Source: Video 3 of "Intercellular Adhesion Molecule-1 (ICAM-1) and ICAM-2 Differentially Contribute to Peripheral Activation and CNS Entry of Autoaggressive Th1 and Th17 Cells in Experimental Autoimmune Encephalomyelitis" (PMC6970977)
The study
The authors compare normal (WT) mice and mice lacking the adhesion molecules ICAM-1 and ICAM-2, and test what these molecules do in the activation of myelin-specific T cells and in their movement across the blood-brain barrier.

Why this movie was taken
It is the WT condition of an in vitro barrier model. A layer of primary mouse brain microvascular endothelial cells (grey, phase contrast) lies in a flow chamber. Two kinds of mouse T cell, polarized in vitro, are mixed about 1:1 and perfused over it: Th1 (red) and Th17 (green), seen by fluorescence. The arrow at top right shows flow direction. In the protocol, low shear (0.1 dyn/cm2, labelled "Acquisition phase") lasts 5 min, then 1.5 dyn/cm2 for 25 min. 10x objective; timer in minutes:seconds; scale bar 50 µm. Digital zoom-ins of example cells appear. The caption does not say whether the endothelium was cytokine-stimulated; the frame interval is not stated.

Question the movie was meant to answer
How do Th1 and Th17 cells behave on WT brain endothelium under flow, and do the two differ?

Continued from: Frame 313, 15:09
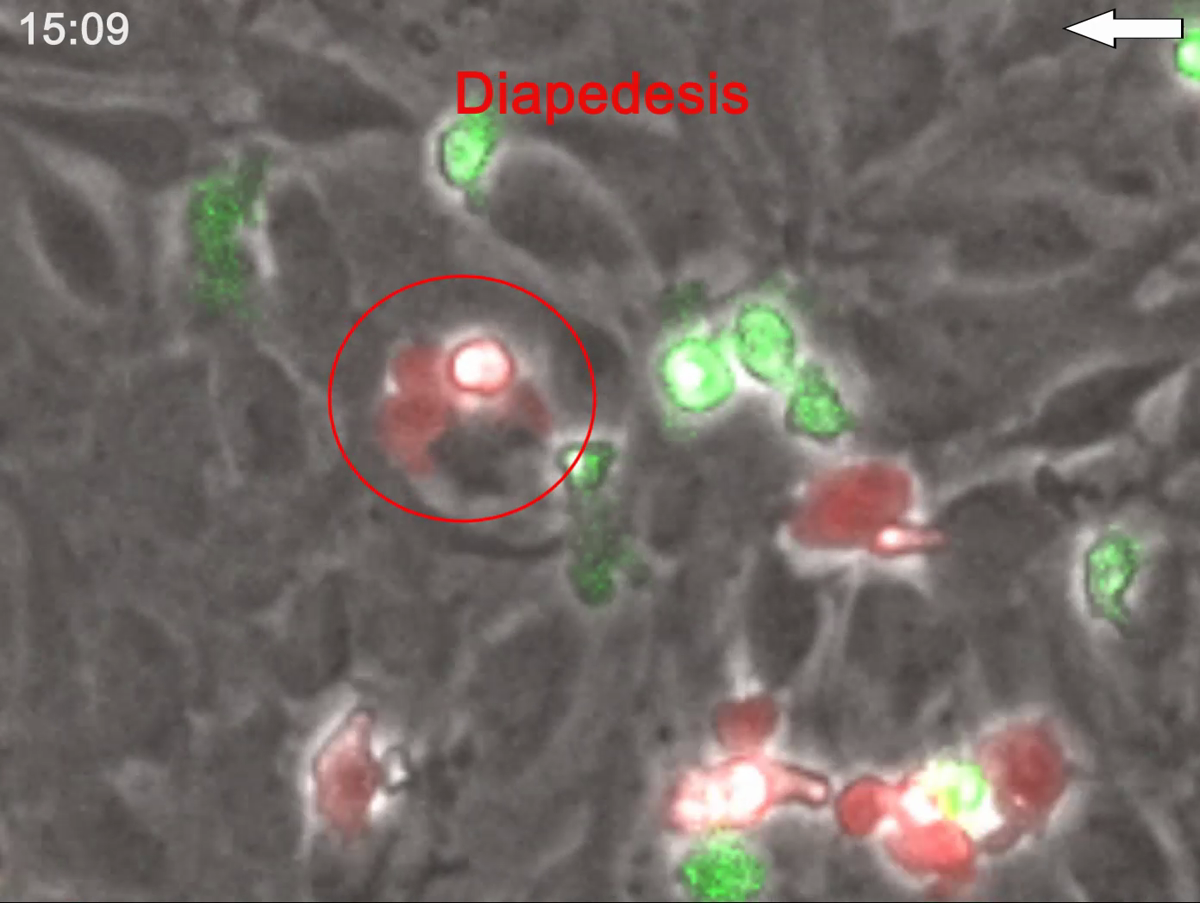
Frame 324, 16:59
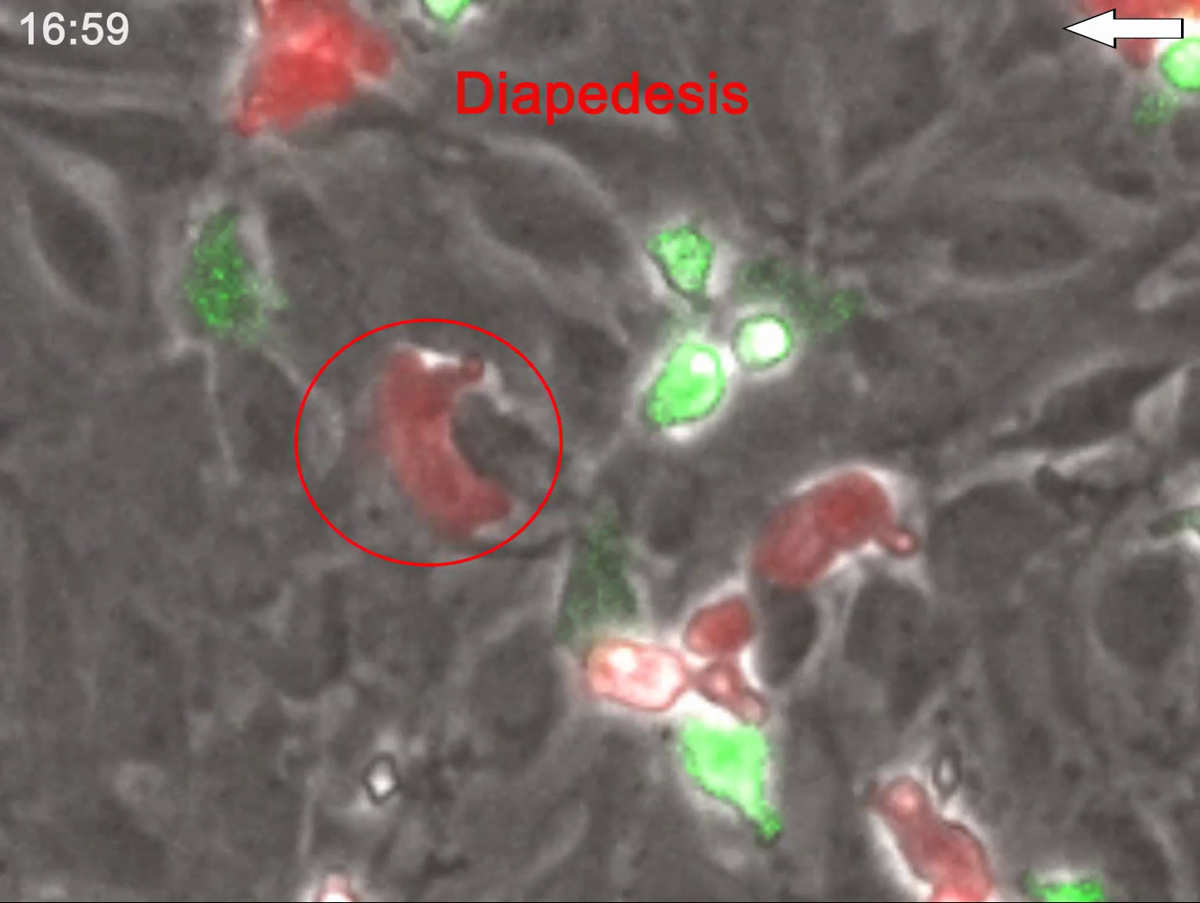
The circled Th1 cell nearly completes diapedesis. Its bright luminal knob shrinks slowly until about 16:19, then quickly collapses to a small, dim tip by 16:59, probably the last of the uropod. Between 16:19 and 16:39 it also withdraws its upstream lobe and lengthens the downstream one, becoming a flat crescent around the probable endothelial nucleus. The cell probably tested two actin-driven fronts, kept one, and pulled its rear through by actomyosin contraction.

A small Th17 cell finishes first: its knob is gone by about 16:09, leaving a broad, dim wedge. The upstream Th1 cell extends downstream, but its spike only shortens to a knob, so rear release, rather than protrusion, seems the slow step there.

In the Th17 cluster, cells regroup and one bright round body shrinks beside a dim, patchy area, possibly its own protrusion or an already crossed neighbour. Haloed Th1 cells meanwhile crawl as a loose group, so contact with the wall does not commit every cell to crossing.

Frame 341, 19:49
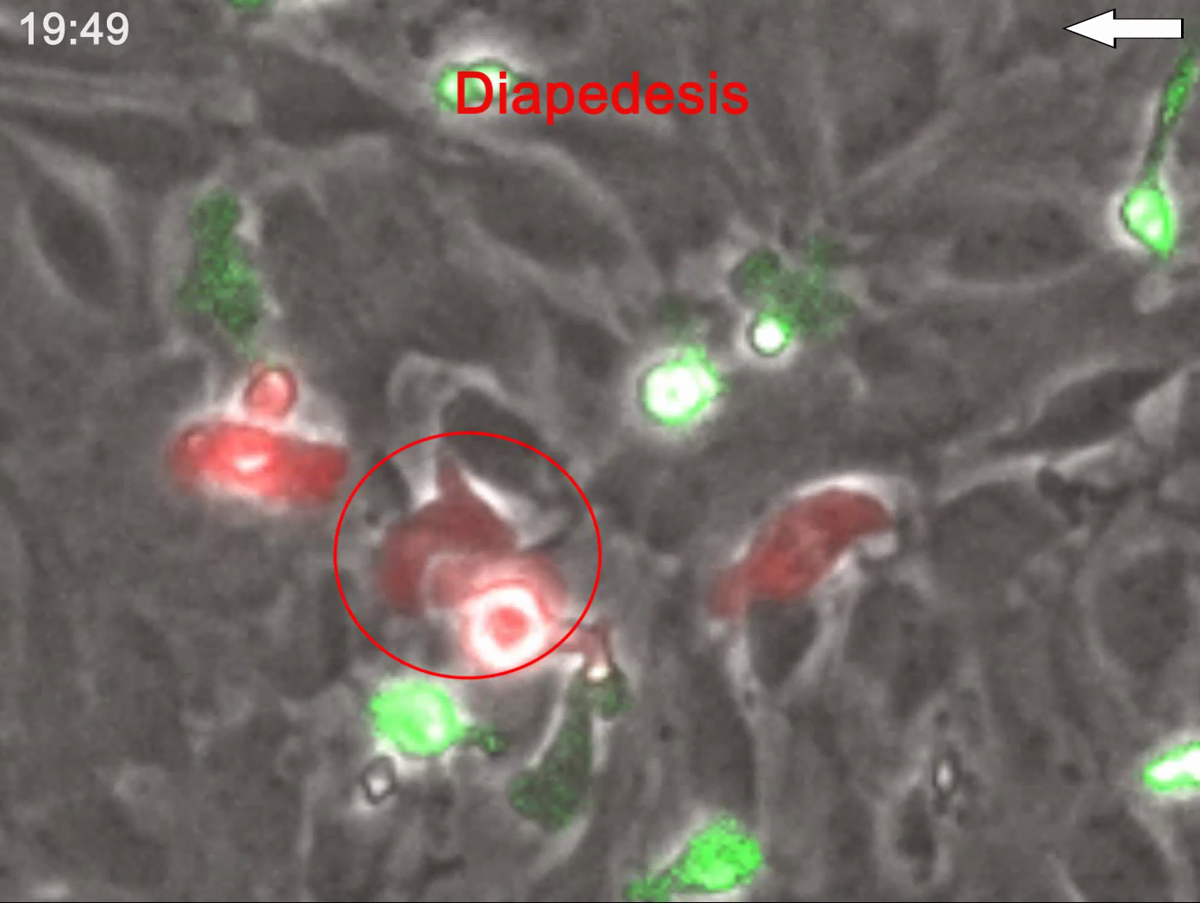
The circled Th1 cell completes diapedesis and stays motile beneath the endothelium. Its last luminal tip is gone by 17:29. The flat body then moves about one round-cell diameter across the flow, putting out several lobes by 18:29–18:49, keeping some and drawing a tapered tail past the endothelial nucleus. Branched, actin-driven protrusions are probably probing the space between endothelium and substrate.

Overlaps now give strong evidence of two levels. The dim Th17 wedge passes under a haloed Th1 cell and emerges on its far side. That Th1 cell then glides over the circled one, while a large Th1 cell passes over the dim Th17 strip, which persists.

The upstream Th1 cell finally loses its knob, confirming slow rear release. In the Th17 cluster, the small round body shrinks further as its patch spreads, favouring its own protrusion; its larger neighbour stays round and luminal. Part of the Th1 group I described was probably the haloed cell's forked tail.

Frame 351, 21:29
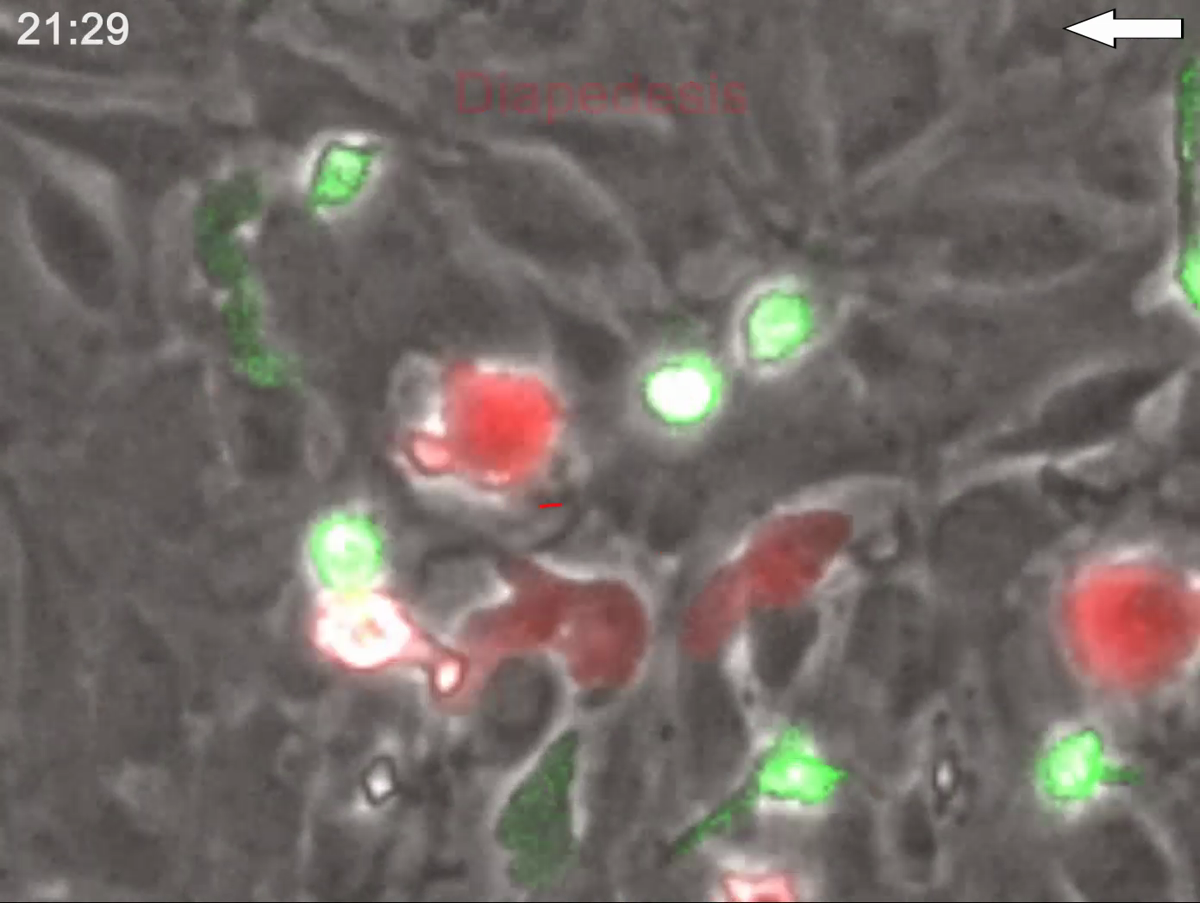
The circled Th1 cell migrates upstream beneath the endothelium, about one and a half round-cell diameters by 21:29. It forks around 20:39, then gathers into a leading lobe with a tapered rear, probably choosing one actin-driven front. The haloed Th1 cell leaves it and crawls downstream, so the two move independently on separate levels. A larger Th1 cell crawls about three diameters upstream with its knob trailing, briefly overlapping the circled cell before rounding up.

The clearest reversal is in the Th17 cluster. From about 20:39 the small bright knob grows back into a round, haloed body while its dim patch fades and is gone by 21:29. The patch was therefore its own protrusion, and this cell has probably aborted diapedesis: a shrinking knob does not guarantee crossing.

The dim Th17 strip lengthens and the Th17 wedge stays flat. Another Th17 cell rounds the haloed Th1 cell and remains in contact, while others crawl with and against flow.

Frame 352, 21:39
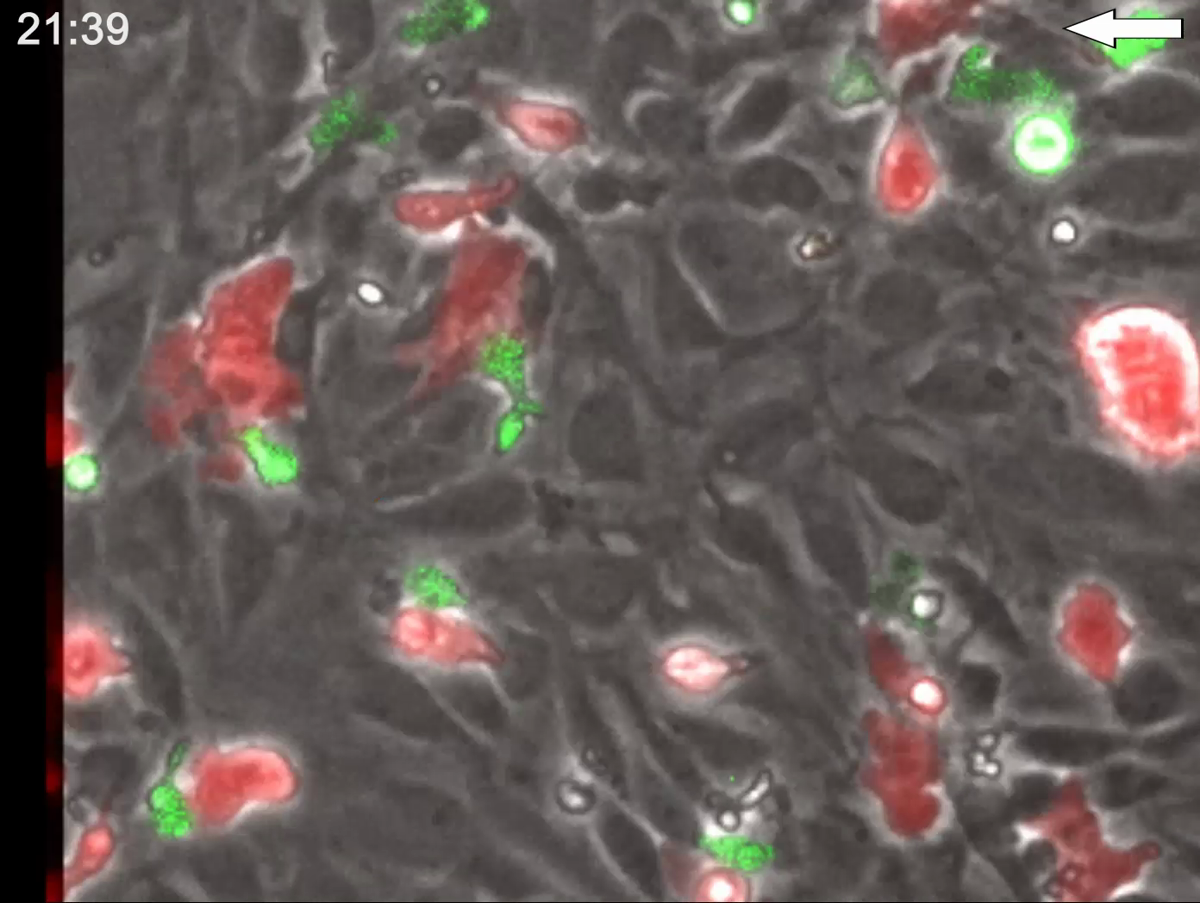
T cells of both subsets occupy the same range of stages in what appears to be another part of the endothelium, so the differences from 21:29 are not ten seconds of remodelling. The circled Th1 cell and its neighbours cannot be followed here, and their outcome stands as last described.

Luminal cells persist late in strong flow: a round Th17 cell and several Th1 cells keep bright halos. Other Th1 cells are broad, lobed and dim, and some Th17 cells are dim and patchy, as expected if they have slipped beneath the endothelium. A small bright Th1 body beside dim Th1 patches could be a luminal remnant of a crossing cell, but the aborted Th17 attempt shows that such a state need not lead to crossing.

Several Th1 cells taper upstream, which fits downstream crawling or drag on their tails, while another tapers across the flow. Several Th17 cells touch or overlap Th1 cells, although crowding could explain this. One frame shows no clear subset difference in behaviour.

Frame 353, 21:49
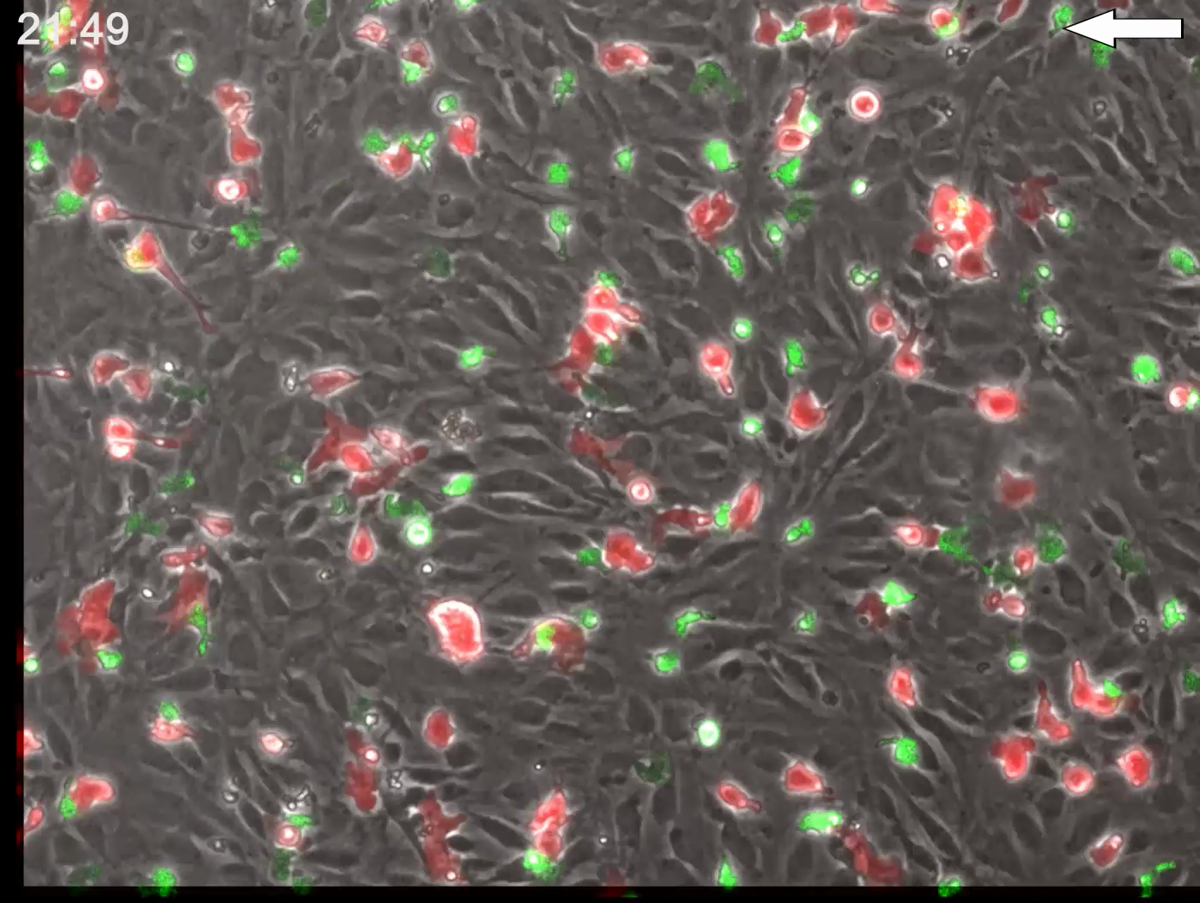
T cells of both subsets hold their positions and shapes over these ten seconds, so bonds still resist strong flow about 17 minutes after the travellers were cleared; the apparent shrinkage is only the zoom opening out. The teardrop Th1 cell, the anchored round Th17 cell and the large haloed Th1 cell can all be matched, and the small bright Th1 body still sits beside its dim patches, so any crossing there has not visibly advanced.

Across this wider stretch of endothelium, haloed luminal cells and dim, probably crossed cells of both subsets coexist, so progress is asynchronous. Toward the downstream side, two Th1 cells trail tails pointing upstream, the longest several cell diameters long. Their rears probably remain bonded while the bodies crawl or are dragged downstream, making rear release a likely brake on luminal movement too.

Th1 cells form the larger clumps, while many Th17 cells sit singly. T cell–T cell adhesion may contribute, but one field cannot establish a difference in crossing.

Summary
T cells cross this model blood-brain barrier in steps, each cell at its own pace. Under weak shear, Th1 and Th17 cells were captured by WT brain endothelium (00:46). The label announces strong shear from 03:16–03:36, but short streaks of travellers persisted to 04:56 and had nearly all gone by 05:06, so the flow probably rose then. Most bound cells held on, and both subsets then polarized and crawled with, across or against flow. In earlier work on such endothelium, ICAM-1 and ICAM-2 were essential for polarization and crawling (PMC3560242); this movie does not test that.

The circled Th1 cell shows a full sequence. It crawled and reversed polarity (08:49–12:29), pushed dim lobes beneath the endothelium from about 13:49, lost its last luminal tip by 17:29 and migrated underneath until 21:29. A Th17 cell had crossed by about 09:09. The marked Th17 cell instead kept crawling, past 28:26.

The endothelium stayed continuous, with little visible rearrangement. At 21:49 luminal and probably crossed cells of both subsets coexisted. Loss of the phase halo, the usual sign in this assay that a T cell is beneath the endothelium (PMC3560242), and overlapping cells imply crossing, but depth was not imaged.

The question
The movie answers the question partly. It clearly shows that both subsets resist flow and crawl on WT endothelium (06:26–23:46). Both also appear to cross: Th1 cells at 13:49–17:29 and 25:36–28:26, and Th17 cells at 08:49–09:09 and by about 16:09. I see no qualitative difference in these steps.

The movie does not show whether the subsets differ in frequency or speed of crossing. Single cells were followed, not a population; the input ratio is only approximate, and the zooms follow chosen cells. Th1 cells have a larger fluorescent outline, roughly twice the area, and clump more (06:26), and their numbers levelled off by about 03:00 while Th17 cells accumulated until nearly 05:00, but delivery could explain that and none of this is a difference in crossing. One WT recording cannot show what the ICAMs contribute; that needs the knockout.

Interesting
First, diapedesis seems reversible. In the Th17 cluster, a shrinking knob regrew into a round, haloed body as its patch faded (20:39–21:29). The endothelium, or the nucleus's passage, may impose a checkpoint. I am moderately sure; confocal imaging with membrane and nuclear labels would test it.

Second, rear release may limit crossing. The upstream Th1 cell's knob persisted for about three minutes after its front had spread (15:09 to about 18:19), and luminal Th1 cells trailed long tails at 21:49. The delay is clear, its cause is not. Myosin II inhibition or labelled LFA-1 could separate weak contraction from persistent adhesion.

Third, crossed cells remain motile. The circled Th1 cell skirted a probable endothelial nucleus, then moved upstream beneath the endothelium (17:29–21:29). I am fairly confident of the motility but not of any directional cue, since this is one cell. Reversing or stopping flow and tracking many crossed cells would show whether shear guides them.

